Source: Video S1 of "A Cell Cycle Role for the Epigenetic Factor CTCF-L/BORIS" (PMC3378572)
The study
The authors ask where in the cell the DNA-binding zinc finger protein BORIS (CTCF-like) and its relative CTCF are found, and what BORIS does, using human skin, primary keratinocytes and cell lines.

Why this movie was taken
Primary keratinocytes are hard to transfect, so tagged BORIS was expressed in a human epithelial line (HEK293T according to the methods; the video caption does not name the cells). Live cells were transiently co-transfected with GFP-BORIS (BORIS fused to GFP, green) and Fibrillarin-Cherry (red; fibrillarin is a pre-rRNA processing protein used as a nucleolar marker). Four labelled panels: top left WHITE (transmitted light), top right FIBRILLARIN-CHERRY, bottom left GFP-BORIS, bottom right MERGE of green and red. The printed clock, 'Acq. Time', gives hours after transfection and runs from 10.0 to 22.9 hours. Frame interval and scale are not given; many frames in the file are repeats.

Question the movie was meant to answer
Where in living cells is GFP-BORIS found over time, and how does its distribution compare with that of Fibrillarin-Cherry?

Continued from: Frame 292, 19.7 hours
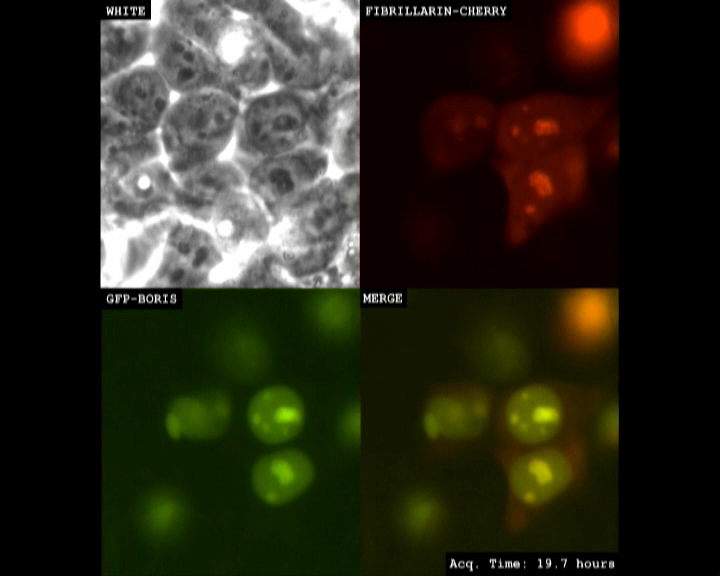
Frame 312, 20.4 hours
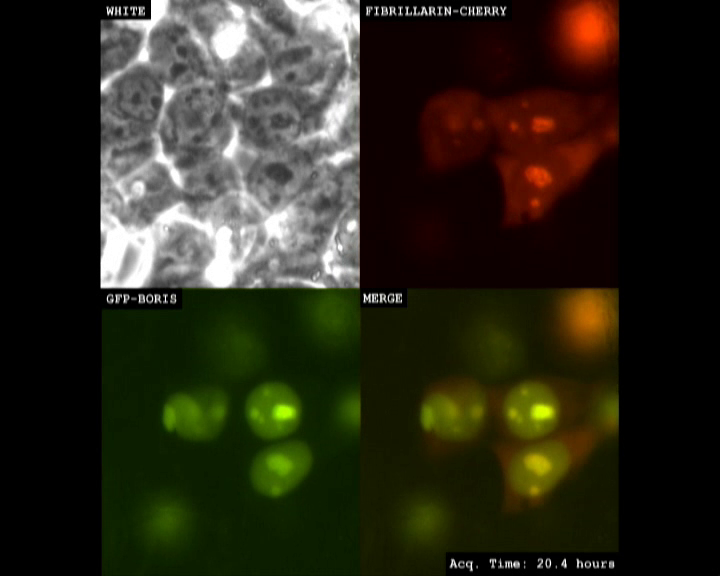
The lower of the paired cells repolarises, probably spreading by actin-driven protrusion at one end while it retracts at the other. Its Fibrillarin-Cherry-filled body extends a broad, tapered process along its upper neighbour as the phase-bright gap there closes, while its opposite tail shortens. Its nucleus elongates toward the process, probably under cytoskeletal tension. The cells now differ clearly in Cherry level across a sharper border, which effectively rules out my binucleate-cell idea.

BORIS remains nucleolar through this reshaping. The lower satellite spot keeps following its fibrillarin focus. The upper main peak brightens until part of it reaches the top of the display range, while the lower one gains no BORIS although its fibrillarin rises. Fibrillarin in the lower main nucleolus is lumpy with a dimmer centre, yet BORIS, still within range there, does not repeat that pattern. This again hints that it extends beyond the fibrillarin-rich region, though blur could smooth it.

In the late expresser, a BORIS patch now overlies one fibrillarin focus, a tentative first sign of nucleolar enrichment. Its Cherry-poor marginal BORIS patch separates more clearly, supporting a lobe or micronucleus.

The neighbour that I thought was respreading instead regains a bright border and becomes granular, possibly from stress.

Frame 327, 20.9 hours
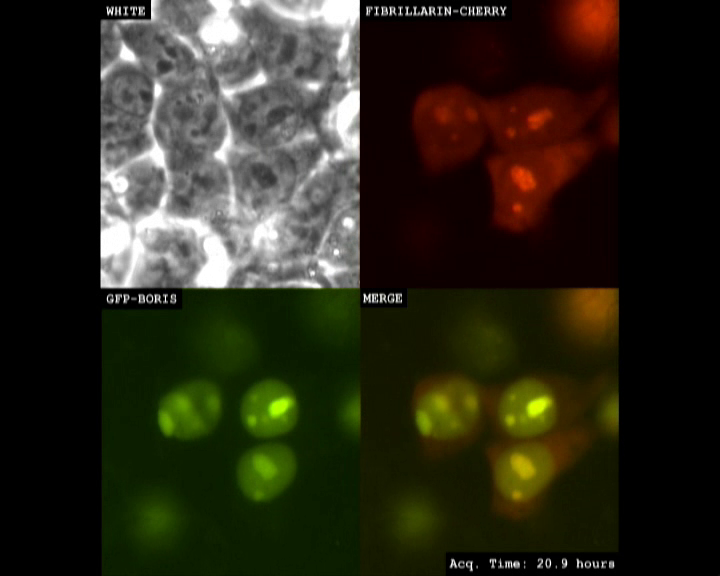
BORIS now concentrates in the late expresser's nucleoli more convincingly: clearer BORIS patches overlie all three visible Fibrillarin-Cherry foci, extending the tentative match at 20.4 hours. Since Cherry preceded this enrichment, BORIS probably joins existing nucleoli as its level rises, although better focus may exaggerate the gain. The bright patch at the nuclear margin still lacks a fibrillarin focus, supporting a lobe or micronucleus.

The upper paired nucleus appears to rotate again. Its main nucleolus tilts while the small fibrillarin foci shift around the nucleus in the same sense, and BORIS stays with each of them, reinforcing retention by nucleolar structure.

The lower cell partly reverses its repolarisation. Its Cherry-filled process narrows while its opposite end broadens and becomes blunt, probably through renewed protrusion there. Its nucleus moves back toward that end and rounds up, as expected if cytoskeletal tension eases; BORIS remains over its main nucleolus and satellite. The granular neighbour loses its distinct curved border, so flattening, displacement or deterioration remain possible.

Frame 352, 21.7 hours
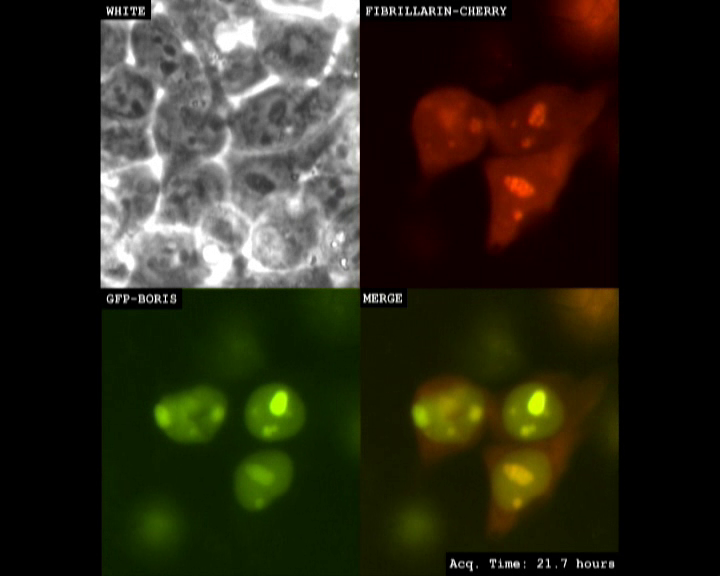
BORIS stays bound to the nucleoli as the upper nucleus keeps rotating. Its main nucleolus swings nearly upright while the small Fibrillarin-Cherry foci circle the same way, each with its BORIS spot. Fibrillarin in both cells' main nucleoli shows bright granules around dimmer spaces. In the lower one BORIS looks smoother than this, but the upper peak now saturates the display almost throughout, so whether BORIS fills its gaps cannot be read. The lower main nucleolus keeps losing BORIS relative to its nucleoplasm even as its fibrillarin rises, so the two proteins are controlled separately.

In the late expresser, BORIS intensifies over one fibrillarin focus but less over the larger, now hazier one, so enrichment is uneven between nucleoli, or one is out of focus. The marginal patch still lacks fibrillarin.

The lower cell's blunt end draws into a tapered tail from 21.0 hours as its nucleus elongates, probably by renewed protrusion or by traction from neighbours. Beneath it, two unlabelled cells gain rounded, bright borders. They differ in size and show no chromosomes, so stress or crowding fits better than division. Above the upper cell, another unlabelled cell loses its bar-shaped nucleolus after about 21.2 hours and its dark material spreads around a pale centre, possibly chromosomes condensing for mitosis.

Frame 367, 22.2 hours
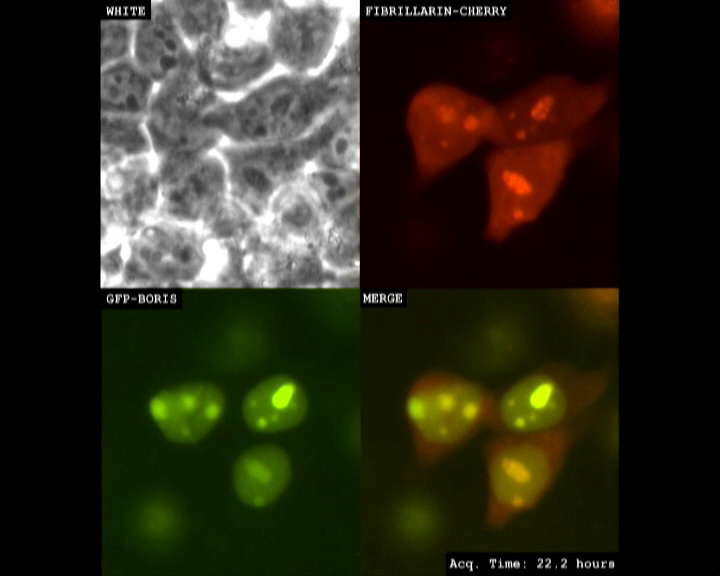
BORIS is now enriched in all the visible nucleoli of the late expresser, including the larger one that lagged at 21.7 hours. Its Fibrillarin-Cherry focus sharpens together with the BORIS spot, so part of that earlier unevenness was probably defocus. A small lower focus also carries BORIS, while the bright marginal patch still has no fibrillarin, again setting it apart from a nucleolus.

The upper nucleus turns partway back and becomes more oval: its main nucleolus tilts away from upright by about 15 degrees, reversing its recent rotation, and the small BORIS spots travel back with their fibrillarin foci. Retention by nucleolar structure therefore holds in both directions.

The lower cell draws back its tapered tail and its process along the upper cell, and its nucleus rounds, as expected if cytoskeletal tension relaxes.

The unlabelled cell above the upper one rounds into a smooth, bright-edged body with dark material near its centre and no nucleoli, making mitotic rounding likely. Beneath the lower cell, the two rounded unlabelled cells lose their borders by 21.9 hours. By 22.2 a smaller ringed body sits beside granular material, suggesting that the larger cell shrank or broke down, although displacement is possible.

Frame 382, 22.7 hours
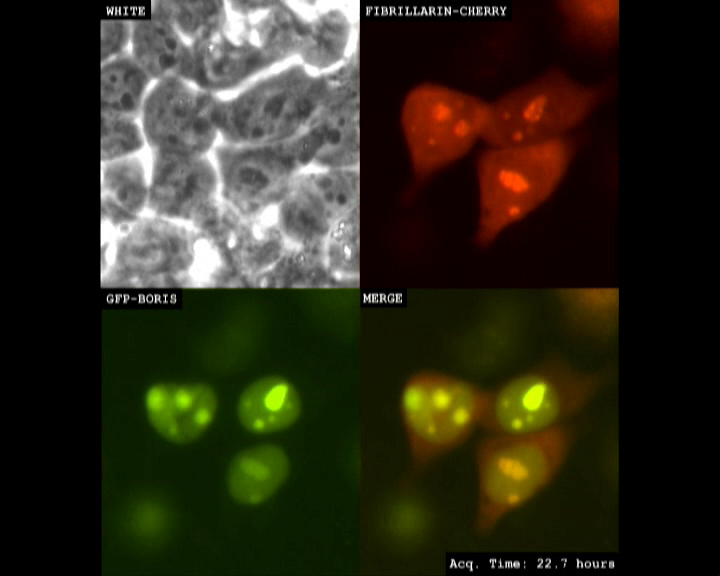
BORIS travels with the late expresser's nucleus as it turns modestly. Its larger Fibrillarin-Cherry foci shift around the nucleus in the same sense, each keeping a BORIS spot that is still brightening, so nucleolar retention now holds through movement in this cell too. The fibrillarin-poor marginal patch moves with them, favouring a nuclear lobe or internal body over the separate micronucleus I allowed earlier.

The upper nucleus largely pauses its rotation. Its main BORIS peak saturates the display, so neither its level nor its overlap with fibrillarin's dimmer centre can be judged. In the lower main nucleolus BORIS keeps fading toward the nucleoplasmic level while fibrillarin stays strong. The lower nucleus elongates obliquely as its cell draws out a tapered tail again, probably under cytoskeletal tension.

The rounded unlabelled cell above the upper one elongates by 22.7 hours, with a constriction beside a rounded lobe, as expected if it is dividing. The gap beneath it widens, probably because mitotic cells loosen and retract their margins; borders beside the late expresser also open. The ringed unlabelled body below loses its ring by 22.4 hours and becomes a compact, granular cell, weakening my suggestion that it broke down.

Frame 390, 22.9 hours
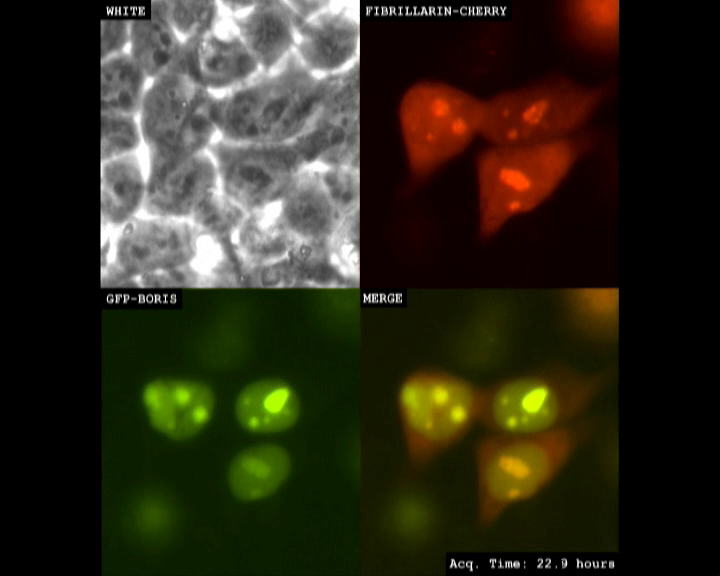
BORIS ends the movie in two nuclear pools: it is concentrated in nucleoli and spread more evenly through the nucleoplasm. All three clear nuclei still carry BORIS peaks over their main Fibrillarin-Cherry foci, but they have not reached one common plateau. The late expresser's peaks are the newest and stand at about 1.8 times its nucleoplasm, the upper main nucleolus still saturates the display, and the lower one is down to about 1.5 times. At 10 hours BORIS showed no clear nucleolar enrichment, so this state developed during expression. Overexpression could have driven it, and overlap alone cannot show what BORIS does there. The late expresser's marginal patch blurs and dims while its nucleoli stay distinct, again separating it from them, though defocus may contribute.

Above the upper cell, the elongated unlabelled cell is replaced by two rounded, similar-sized cells side by side with a bright border between them, so it has probably completed division. The gap beneath them largely fills with pale, thin-looking cytoplasm, probably a lamellipodium from the upper cell, since Cherry barely extends there. The widening at 22.7 hours was therefore transient. The lower cell's tail shortens slightly.

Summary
Transfected epithelial cells make two tagged proteins that reach nucleoli on different schedules. At 10.0 hours GFP-BORIS already fills nuclei evenly, so its import and retention are efficient, while Fibrillarin-Cherry forms faint foci over a cytoplasmic haze. By 11.2–12.4 hours fibrillarin sits in phase-dense nucleoli without clear BORIS enrichment. A slight BORIS excess appears in the upper of two adjoining cells near 13 hours and in the lower by about 15; both are plain by 17.5, and small foci follow by 18.4. A later expresser repeats the order: fibrillarin foci at 18.4, BORIS enrichment at 20.0–20.9. BORIS spots follow their nucleoli as nuclei rotate, so nucleolar structure probably retains them, while a nucleoplasmic pool persists. From about 19 hours the lower main nucleolus loses BORIS while the upper one keeps gaining. Meanwhile neighbours spread and close the early gaps, and one unlabelled cell rounds and probably divides at 22.7–22.9 hours. The strongest early expresser rounded up, then collapsed at 13.5–13.7 hours, losing diffuse Cherry but keeping nuclear BORIS. It probably died, since its nucleus then shrank and its Cherry never recovered.

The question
GFP-BORIS is nuclear throughout, first spread evenly, then both nucleoplasmic and enriched in nucleoli marked by Fibrillarin-Cherry. Fibrillarin differs: it is nucleolar earlier and also hazes the cytoplasm, where BORIS is scarcely seen. The movie answers clearly for three cells: 10.0 and 12.4 hours show nearly even BORIS, 17.5 shows enrichment in the paired nuclei, and 20.4–22.9 extend it to the late expresser. It answers only partly for BORIS in general, because the protein is overexpressed, few cells are followed, and blur hides subnucleolar position. An earlier study fits: in living HEK293T cells GFP-BORIS accumulated progressively in nucleoli in about 71% of transfected cells, GFP-CTCF stayed evenly nuclear, and stained endogenous BORIS lay beside fibrillarin in nucleoli (PMC3139640). The movie does not show what BORIS does there.

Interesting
1. BORIS enters nucleoli hours after fibrillarin. Level alone seems insufficient, because the strongest expresser held more nuclear BORIS at 10 hours without a clear peak. Time since synthesis, modification or limiting partners might matter; UBF, which BORIS binds through its zinc fingers (PMC2993708), is one candidate. The order is fairly secure, the cause a guess. Test it with inducible BORIS at graded doses and zinc-finger mutants.

2. BORIS is smoother than fibrillarin inside nucleoli (17.5–20.4 hours, where neither signal saturates). It might occupy fibrillar centres, or another compartment beyond the dense fibrillar component. Confidence is low, because blur could smooth it, and later the upper nucleolus saturates the display and cannot be used. Super-resolution imaging with UBF and nucleophosmin markers, plus ribosomal DNA ChIP, would test this.

3. The paired cells diverge. In the lower main nucleolus, BORIS excess over nucleoplasm roughly halves between 18.4 and 22.9 hours, while fibrillarin there rises and its edges stay equally sharp, so defocus and bleaching are unlikely causes. The upper one rises until it saturates the display. BORIS might exchange with cell state or rRNA synthesis; the divergence is fairly secure, the cause unknown. FRAP, confocal volumes and polymerase I inhibition would help.

